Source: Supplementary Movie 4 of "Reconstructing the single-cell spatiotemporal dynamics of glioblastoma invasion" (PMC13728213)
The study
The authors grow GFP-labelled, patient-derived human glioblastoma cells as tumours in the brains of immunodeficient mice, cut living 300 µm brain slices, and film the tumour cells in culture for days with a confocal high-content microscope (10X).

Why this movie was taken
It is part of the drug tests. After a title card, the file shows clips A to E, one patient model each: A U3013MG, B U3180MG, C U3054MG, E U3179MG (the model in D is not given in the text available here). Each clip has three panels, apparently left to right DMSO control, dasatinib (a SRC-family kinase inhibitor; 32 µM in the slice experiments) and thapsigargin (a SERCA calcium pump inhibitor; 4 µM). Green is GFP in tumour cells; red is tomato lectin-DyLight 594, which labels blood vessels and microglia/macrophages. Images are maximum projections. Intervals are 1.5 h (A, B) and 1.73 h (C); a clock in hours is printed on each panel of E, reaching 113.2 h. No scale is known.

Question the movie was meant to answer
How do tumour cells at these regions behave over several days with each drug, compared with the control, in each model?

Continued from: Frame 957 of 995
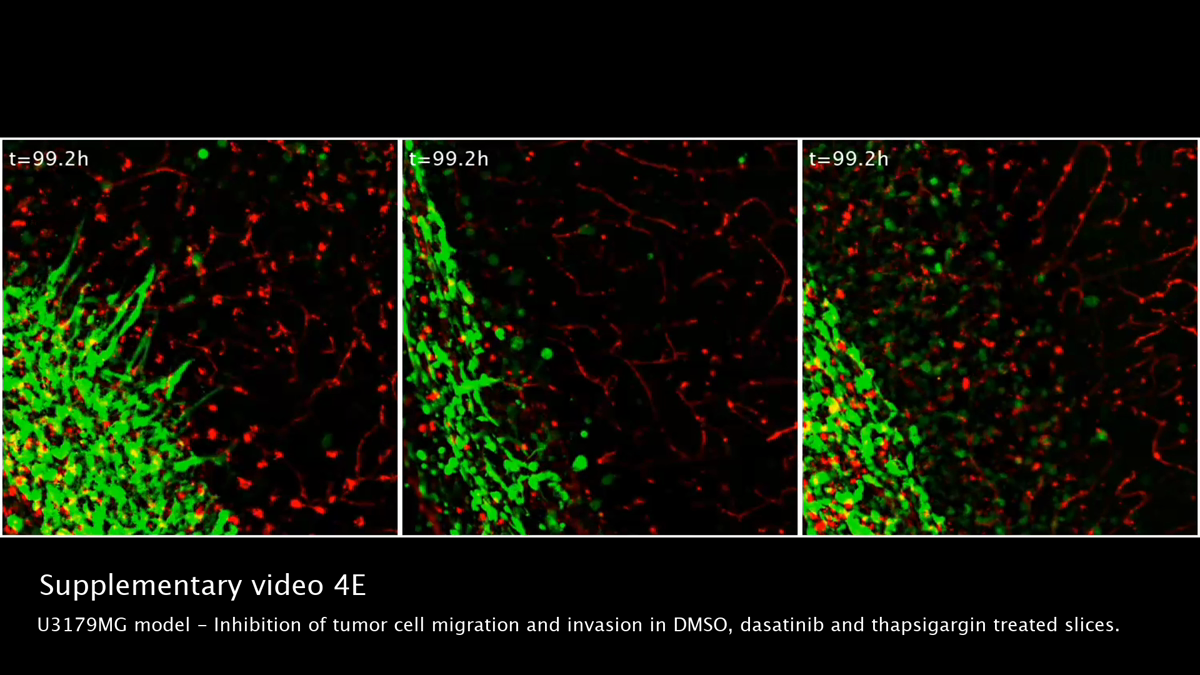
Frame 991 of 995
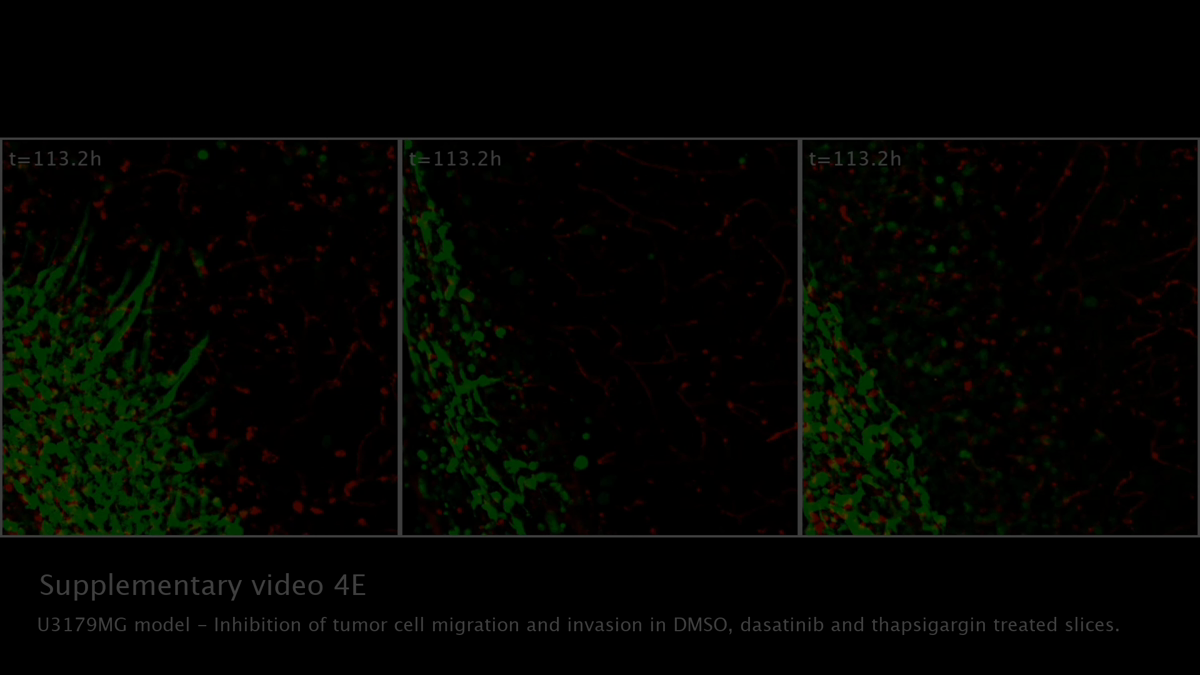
In DMSO, U3179MG cells keep pushing their front outward to the end: three thick processes reach slightly farther by 111.6 h, and one short, blunt cell draws out into a long spike. A thinner neighbour shortens and dims, so the cells probably extend, test and withdraw protrusions, keeping those that find adhesion. The packed mass creeps only slightly along its lower flank, again showing bodies lagging behind their processes.

In dasatinib, the branched cell holds its place without advancing and the loose network keeps its border. One rounded GFP-positive body ahead of it is no longer visible there by the end, through death, movement or a depth change, while another stays. In thapsigargin, the compact border barely shifts and the dim round bodies ahead remain, their identity unresolved.

Both drugs therefore leave many GFP-positive cells without the DMSO-like fan, fitting restrained invasion better than complete killing, though GFP cannot prove viability. The final dimming is a fade.

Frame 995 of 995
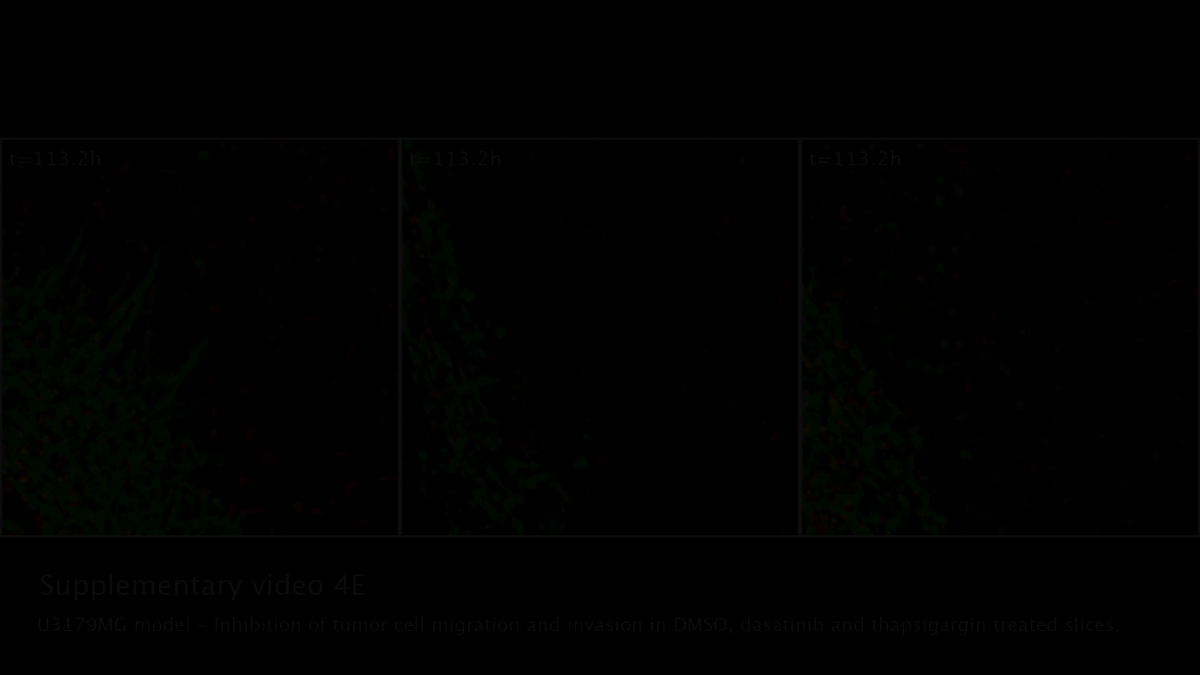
The U3179MG slices do not change here: the clock stays at 113.2 h while the clip fades, and every cell keeps its place, so the dimming says nothing about GFP loss or death.

The held endpoint leaves the DMSO mass with its thick outward processes, the dasatinib cells as a loose network with one branched cell at its border, and the thapsigargin cells as a compact border with dim round bodies ahead.

Across the five models, DMSO cells generally kept invading or remodelling, by vessels, open tissue or a massed front. Dasatinib most consistently limited advance while many cells persisted, fitting slowed adhesion turnover. Thapsigargin varied more: U3220MG first spread along vessels, whereas U3054MG dwindled from few cells. Calcium-store loss probably acts more slowly and depends on the model, but unequal starting regions and one slice per condition prevent ranking the drugs.

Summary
Human glioblastoma cells invade living mouse brain by extending processes along capillaries, across open tissue, or outward from a packed mass.

In DMSO, U3013MG moved beyond its starting border by 16.5 h and used both routes; its open-tissue cells rounded abruptly at 52.5 h, then recovered. U3180MG spread from one corner, rounded briefly at 69 h, then formed aligned streams by 103.5 h. U3054MG hugged vessels; many cells rounded by 57.1 h, but some spread again and one climbed a vessel by 81.3 h. U3220MG sheathed capillaries by 34.0 h and became a dense front by 97.9 h. U3179MG built a fan of long processes by 83.7 h while its mass crept.

In dasatinib, cells persisted but advanced little, probably because SRC block slows adhesion turnover. In thapsigargin, most populations stalled; U3220MG first formed vessel-guided strands, and U3054MG lengthened by 38.1 h, then rounded and vanished in place. Calcium-store loss and ER stress probably act gradually. Capillaries fragmented in many slices, DMSO included, so vessel decay is not drug-specific, and changing lectin signal distorts how much of it there is.

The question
The movie answers this partly. DMSO cells kept invading or remodelling in all five models (frames 231, 463, 615, 825, 991). Dasatinib most consistently restrained advance without clearing the cells: U3180MG entered as short cells without streams, covering about 10% of the view at the end against 23% in DMSO and 3% in thapsigargin (463), U3054MG stayed rounded in its corner (595), U3220MG barely crossed its border (825), and U3179MG lost its outward tuft and thinned (957), although a bulge and sudden recoil of the whole slice complicate that border. Thapsigargin depended more on the model: U3180MG stayed near its lectin-positive band (463), U3054MG declined from few cells, probably by death (595), and U3220MG spread before stalling (749, 825). Unequal starting regions (281, 623), one slice per condition, an inferred panel order, abrupt resets of view or brightness and no viability marker prevent ranking drugs or measuring killing.

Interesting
1. In DMSO, U3179MG processes reach far out while the mass barely follows (957–991). Cell–cell attachment or trapped nuclei may limit bodies. I am confident of the mismatch, not its cause. Nuclear labelling with N-cadherin or myosin II inhibition would test it.

2. In DMSO, U3220MG slices contain rounded bodies carrying lectin and GFP; those near one vessel seem to gain GFP and lose lectin (623–825). They could be tumour cells binding lectin, macrophages taking up tumour material, or replacement by new cells. Round lectin-positive bodies look sparser after myeloid depletion in another movie of this study, so many are probably macrophages/microglia. Confidence is low to moderate. Human-nuclear and IBA1 staining, plus a host macrophage reporter, would separate these.

3. Vessel contact may hold tumour cells in shape under stress. In DMSO, most U3013MG cells in open tissue round up together at 52.5 h and recover within hours, while several on capillaries stay elongated (231); in thapsigargin, U3220MG ends as smooth strands on vessel paths beside rounded clusters (749–829). The shape differences are clear; protection is a guess, since adaptable cells might simply choose vessels. Integrin block on vessels, a CHOP reporter and a death dye, compared by distance to vessels, would test it.

